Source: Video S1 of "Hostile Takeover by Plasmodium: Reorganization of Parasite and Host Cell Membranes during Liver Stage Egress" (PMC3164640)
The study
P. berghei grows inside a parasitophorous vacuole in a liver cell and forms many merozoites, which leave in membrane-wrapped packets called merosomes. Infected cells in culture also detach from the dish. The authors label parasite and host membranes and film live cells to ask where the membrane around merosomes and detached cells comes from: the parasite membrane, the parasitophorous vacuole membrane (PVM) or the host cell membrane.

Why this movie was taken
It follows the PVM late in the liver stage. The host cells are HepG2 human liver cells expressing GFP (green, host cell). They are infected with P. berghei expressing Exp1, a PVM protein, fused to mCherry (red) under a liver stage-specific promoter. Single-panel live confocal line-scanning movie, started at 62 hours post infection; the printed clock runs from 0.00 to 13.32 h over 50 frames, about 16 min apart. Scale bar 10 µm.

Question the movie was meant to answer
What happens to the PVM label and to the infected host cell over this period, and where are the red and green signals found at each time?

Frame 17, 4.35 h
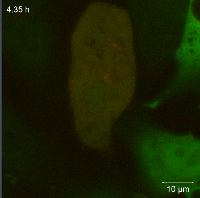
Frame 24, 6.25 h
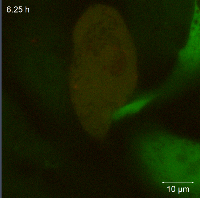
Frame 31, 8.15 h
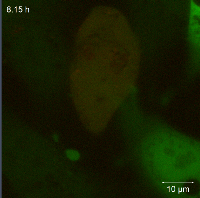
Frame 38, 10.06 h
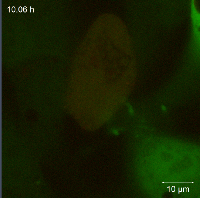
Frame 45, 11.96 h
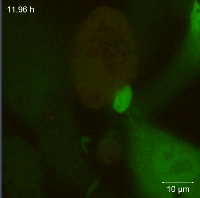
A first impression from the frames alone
The two-label bodies may be one floating fragment left by the retracting process, not a series of merosomes. Seen: round bodies with both GFP and diffuse mCherry are noted at 4.6-5.4 h (about 6 µm), 7.3-7.6 h (about 2.5 µm, faint) and from 10.87 h (about 8 µm). All are in the same small area, near where the infected cell's tapered process ended at 2.99 h, before it withdrew by 3.26 h. Inference: a single sphere rising and sinking through the confocal slice would show different diameters at different times. It would carry both labels if the process tip pinched off after PVM rupture. That would be a parasite-free retraction fragment that mimics a merosome. The origin is not seen, so separate merosomes or another infected cell remain possible.

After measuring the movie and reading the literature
Two-label bodies beside a malaria-infected liver cell
In one film of one malaria-infected liver cell, round bodies carrying both the host label and a label released from the parasite's vacuole appeared beside the shrinking cell, more than one at a time; they may be shed pieces of host cell, but their shedding was not seen and the film cannot show that they lack parasites.

What cannot be shown comes first. No shedding event is seen, no z-stack or parasite marker exists, and my texture test for merozoites has low power: parasite-zone discs dimmed to the body's brightness overlap its values. This is one infected cell in one movie.

Late in the liver stage the membrane around the parasite breaks and its protein spreads through the host cytoplasm. Between frames 5 and 8 mCherry fills this GFP-labelled cell and a thin side process running out of the lower image edge. By frame 9 that process is gone, and the cell then shortens and rounds.

The first reader's bodies are real. There are three sightings: frames 16-21 at the lower edge, a tiny one in frames 28-29, and a 6.5-8.1 µm disc in frames 41-50. Brighter GFP-only neighbours and fragments carry almost no red, so this is not bleed-through.

They are not all one object. A second small two-label spot is in view beside the first body in frames 19-21, and another beside the late disc in frames 42-43. None of 625 other green spots of like brightness carried as much red, although two brighter green spots carried some. Whether the larger sightings are the same object returning stays open: size is clipped and the label ratio does not separate them.

The best-supported origin, at about one in two, is shed cytoplasm of this cell. The first body enters where the side process left the image. The label ratio overlaps that of the process and is mostly lower than in the whole cell, but it also overlaps the cell's lower end, so it cannot point to the process alone. The late disc keeps its red while the cell fades, so it is separate by then. Green texture in the disc resembles parasite-poor cytoplasm rather than the merozoite zone, without a brightness match.

Against this, the bodies come from outside the field or plane, so another infected cell could have supplied them. None of five other movies shows such a body, though none has both labels. In S4 a process thins and breaks near rounded debris; in S2 a process withdraws cleanly. A merosome from this cell is less likely: no bud is seen, and PMC5388802 reports that merosome separation in culture was not recorded without shear. That paper's large blebs at the same stage are another possible source.

The source paper shows this cell only to 2.72 h and does not mention the bodies in the text read. Blebs and retraction remnants are ordinary; what is left is their pairing with a released vacuole protein in one cell. A z-stack with a DNA or merozoite marker would decide.

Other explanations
Probabilities for origin; the best explanation has 0.5.
R1. Merosome or fragment from another infected cell outside the field: about 0.3. FOR: bodies come in from the edge or from outside the plane. AGAINST: nothing decisive; no second infected cell is in view.
R2. Merosome budded by this cell: about 0.12. FOR: merosomes carry dispersed mCherry; parasite-free is not proven; cell section fell 596 to 541 µm² between frames 39 and 40, just before body 3 appeared. AGAINST: no bud or neck seen; body 3 appears about 20 µm away; green texture resembles parasite-poor cytoplasm; PMC5388802 states that merosome formation was never recorded in vitro and was seen only after pipetting shear.
R3. Bleed-through, autofluorescence or debris: under 0.02 for the large bodies; about 0.1 for the smallest spots, as two green spots also carry some red.
R4. Other or undecided: the remainder.
Separate question, number of bodies: exactly one sphere about 0.05. One large body seen three times plus small ones is open, about 0.4: size is clipped or plane-dependent, and ratio does not separate the sightings.

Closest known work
Nearest: PMC5388802 (opened). Same parasite and stage: after PVM rupture host actin separates from the membrane, large blebs form, the cell rounds up; merosome separation in vitro was not recorded without shear. Differs: the passages read do not describe released bodies with a PVM protein, or parasite-free ones. PMC3164640 (opened): same movie; reports mCherry dispersal and merosome budding, not these bodies. PMC10165398 (opened): detaching HeLa cells leave retraction fibres; no infection, fibres rather than 6-8 µm bodies. PMC7617726, PMC11473597, PMC9023195 (abstracts only): migrasomes, cytoplasm-filled vesicles on retraction fibres. PMC9520272 (abstract only): EV-associated proteins in P. vivax hypnozoite infection. Left as new: free two-label bodies, at least two at once, beside one infected cell after PVM rupture.

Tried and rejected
Diameters as proof of one sphere: body 1 is clipped by the edge. Ratio as a test of identity: 0.61-0.67 early, 0.70-0.82 later (0.45 and 0.63 with green overlap), while the cell drifts about 0.96 to 1.04; undecided. Brightness: body/cell red about 0.42 at frame 20, 0.55-0.73 later; would fit different bodies, or one that was outside the illuminated field; undecided. Red texture: I first took it as showing no merozoites; the brightness-matched control showed that the power is low, so that claim is withdrawn. Small-spot first null (negative peaks to 3.5) left several spots unproven; the green-spot null (0 of 625) is better. Budding at frames 39-40: area drop alone could be retraction or focus.

